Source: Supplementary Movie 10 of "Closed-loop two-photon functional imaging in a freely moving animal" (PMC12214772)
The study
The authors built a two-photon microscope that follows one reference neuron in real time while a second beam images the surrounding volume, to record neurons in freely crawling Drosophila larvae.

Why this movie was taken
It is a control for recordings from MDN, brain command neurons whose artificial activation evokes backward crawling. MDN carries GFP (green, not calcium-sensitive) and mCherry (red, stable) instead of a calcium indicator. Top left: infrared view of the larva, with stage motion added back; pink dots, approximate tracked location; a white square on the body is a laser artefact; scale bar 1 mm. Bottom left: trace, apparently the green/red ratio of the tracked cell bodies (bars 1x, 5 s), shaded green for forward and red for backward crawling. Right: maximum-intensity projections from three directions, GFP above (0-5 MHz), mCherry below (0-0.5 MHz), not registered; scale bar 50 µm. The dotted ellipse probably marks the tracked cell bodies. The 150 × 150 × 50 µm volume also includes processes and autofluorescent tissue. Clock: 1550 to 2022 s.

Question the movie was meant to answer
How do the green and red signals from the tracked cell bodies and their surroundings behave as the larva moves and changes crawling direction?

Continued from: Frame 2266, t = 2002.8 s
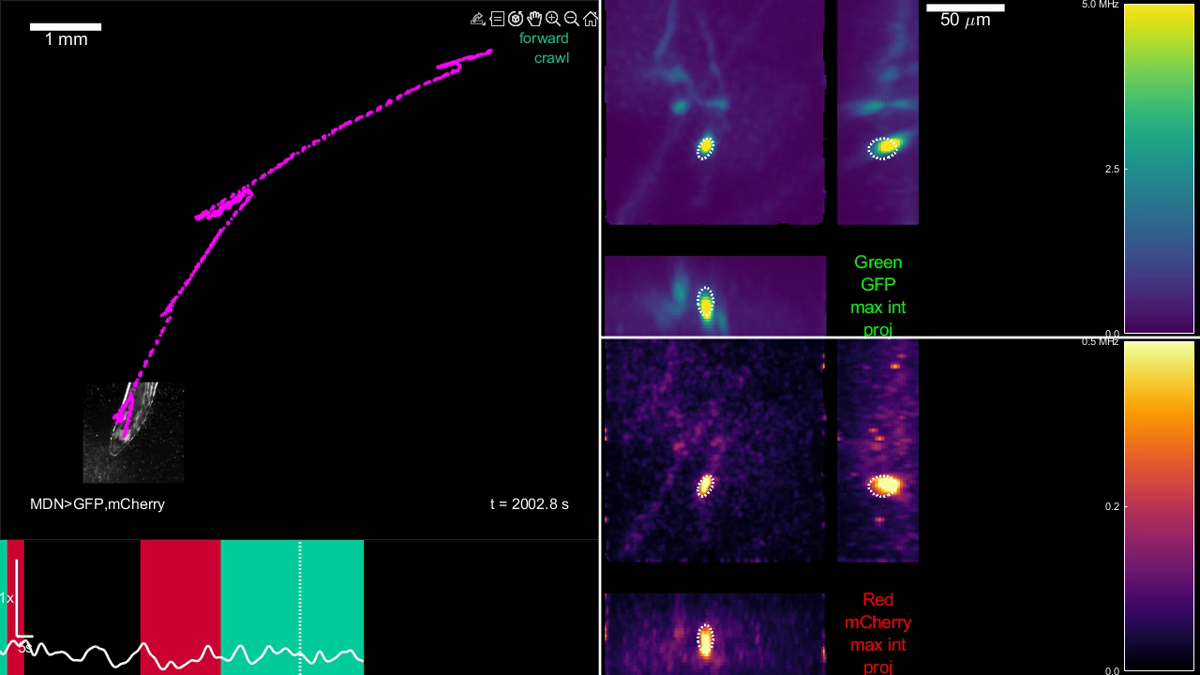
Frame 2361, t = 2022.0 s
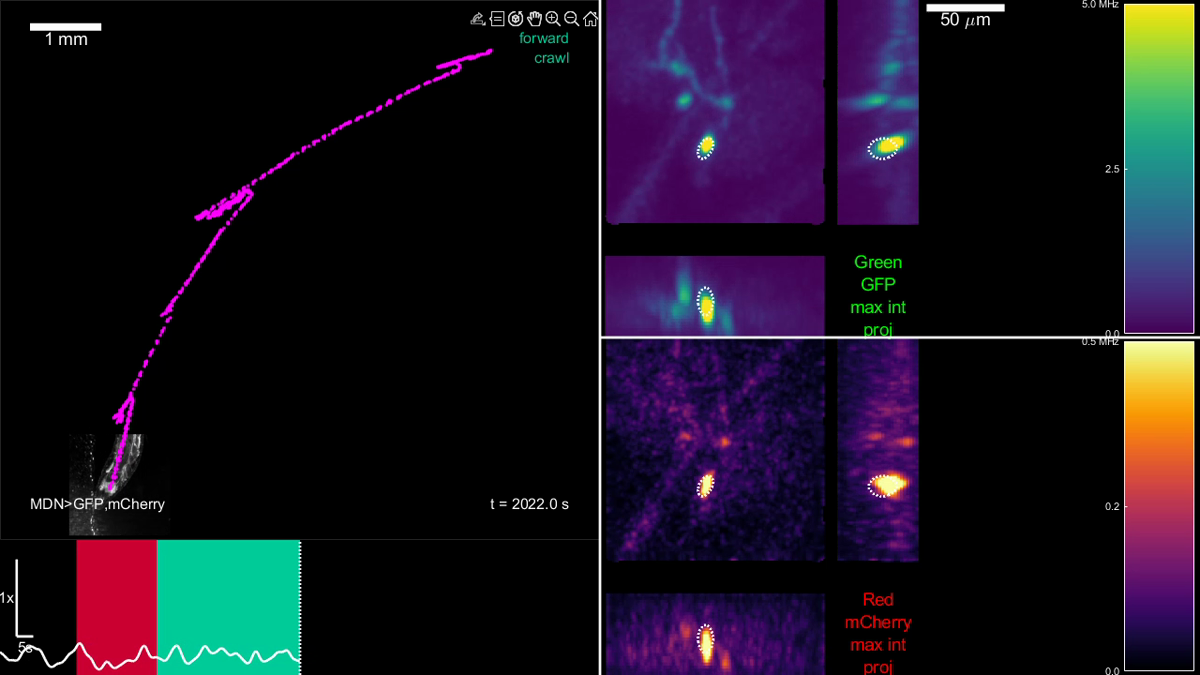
The larva crawls forward for about another 0.7 mm, a little faster than before but about half its pace near 1900-1914 s, so its waves have probably not fully regained grip. MDN's green/red ratio only ripples, by about 0.1-0.2 of the 1x bar, the same non-neural background as in earlier forward bouts.

The brain probably flexes repeatedly around a similar pose. MDN's fine branches fade in GFP, return around 2009 s, blur again, then sharpen by 2022 s as the neighbouring body becomes compact. That body and the right-hand node then show paired mCherry spots. Their GFP is about 11-15 times their mCherry, against only 4-5 times in the straight diagonal, so they are likely labelled MDN while the diagonal resembles autofluorescent background. mCherry patches near 2009 s vanish within about 3 s without clear GFP partners, probably passing autofluorescent tissue. The soma stays bright in both colours, so bleaching has not depleted it.

Across the record, inert label produced peaks in both directions, and many crests followed individual backward steps. A calcium response must therefore exceed this background or outlast it; being time-locked to a movement is not enough, because the artefact can be time-locked too.

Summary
MDN neurons are brain command cells whose activation evokes backward crawling; their somata lie medially in the brain and their axons descend to the nerve cord [PMC6097840]. Here they carry inert GFP and stable mCherry, so ratio fluctuations should mainly reflect movement, optics and noise.

The larva switched direction repeatedly (first at about 1554, 1562 and 1580 s). It stepped and bent back at about 1637-1652 s, then crawled forward some 3.5 mm until 1724 s. Its long retreat to 1853 s covered only about 0.75 mm, in ten separate steps. A new heading followed, then brief reversals at 1893 and 1915 s, small backward slips until about 1956 s, and slow forward crawling from about 1979 s to 2022 s.

The neighbouring body swung about 60° around the soma, at a nearly constant 30-32 µm, as the larva's heading turned by a similar angle. Fast swings of 20-30° at head bends (about 1649, 1850 and 1896 s) were added to this, so much apparent brain rotation was the head or animal turning.

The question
The tracked soma kept strong GFP and mCherry throughout, without obvious lasting bleaching. Direction made no sustained difference: the ratio averaged 0.28 of the 1x bar in forward and 0.29 in backward crawling. In the companion MDN>GCaMP6f recording (Supplementary Movie 8), it averaged about 0.2 and 0.7. Earlier MDN recordings likewise found calcium raised during backward crawling [PMC10303936].

The control is not flat, however. Ripples of 0.1-0.4 and peaks of 0.4-0.55 (about 1555, 1649 and 1850 s) appeared. During the long retreat, the ratio rose on average from 0.23 to 0.41, about 3 s after a backward step. A crest came within about 4 s of every one of seven backward onsets, where two or three would be expected by chance, although this was noticed after the fact. Background rose with the ratio across the whole volume in both channels, and GFP area in the soma followed the ratio while mCherry area over the record did not. Surrounding structures changed more than the soma, often in both channels.

The movie cannot separate brain motion, scattering, photon noise and display processing, because GFP saturates the display, separate intensity traces are absent, and this is one animal.

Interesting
1. Artefact locked to backward waves (about 1737-1850 s). Each wave probably jolts the brain and degrades the signal. The timing is clear; the mechanism is not. Correlated step-like calcium signals therefore need this control, while a plateau lasting through the bout would be hard to explain this way. Step-triggered averages of raw GFP and mCherry would test it.

2. The long diagonal strand lies along the body axis toward the head, and its GFP is only 4-7 times its mCherry, like brain background. The neighbouring body, branched strands and right-hand node reach 11-19 times. The strand is probably autofluorescent, perhaps gut, trachea or nerve, and the tracked soma and neighbour, lying on either side of it, may be MDN cells of the two hemispheres. Confidence is moderate for the first and low for the second. Larvae without the driver, and stained brains, could settle both.

3. The retreat was slow because backward steps of about 0.1 mm came only every 10 s or so, with some slipping forward between. Curved edges, probably a fluid boundary, appeared after the reversal at 1724 s, so they did not obviously cause it. Near 1646 s, in contrast, an edge lay at the head before the larva pulled back. Crawling on dry and wetted surfaces would test whether such edges matter.

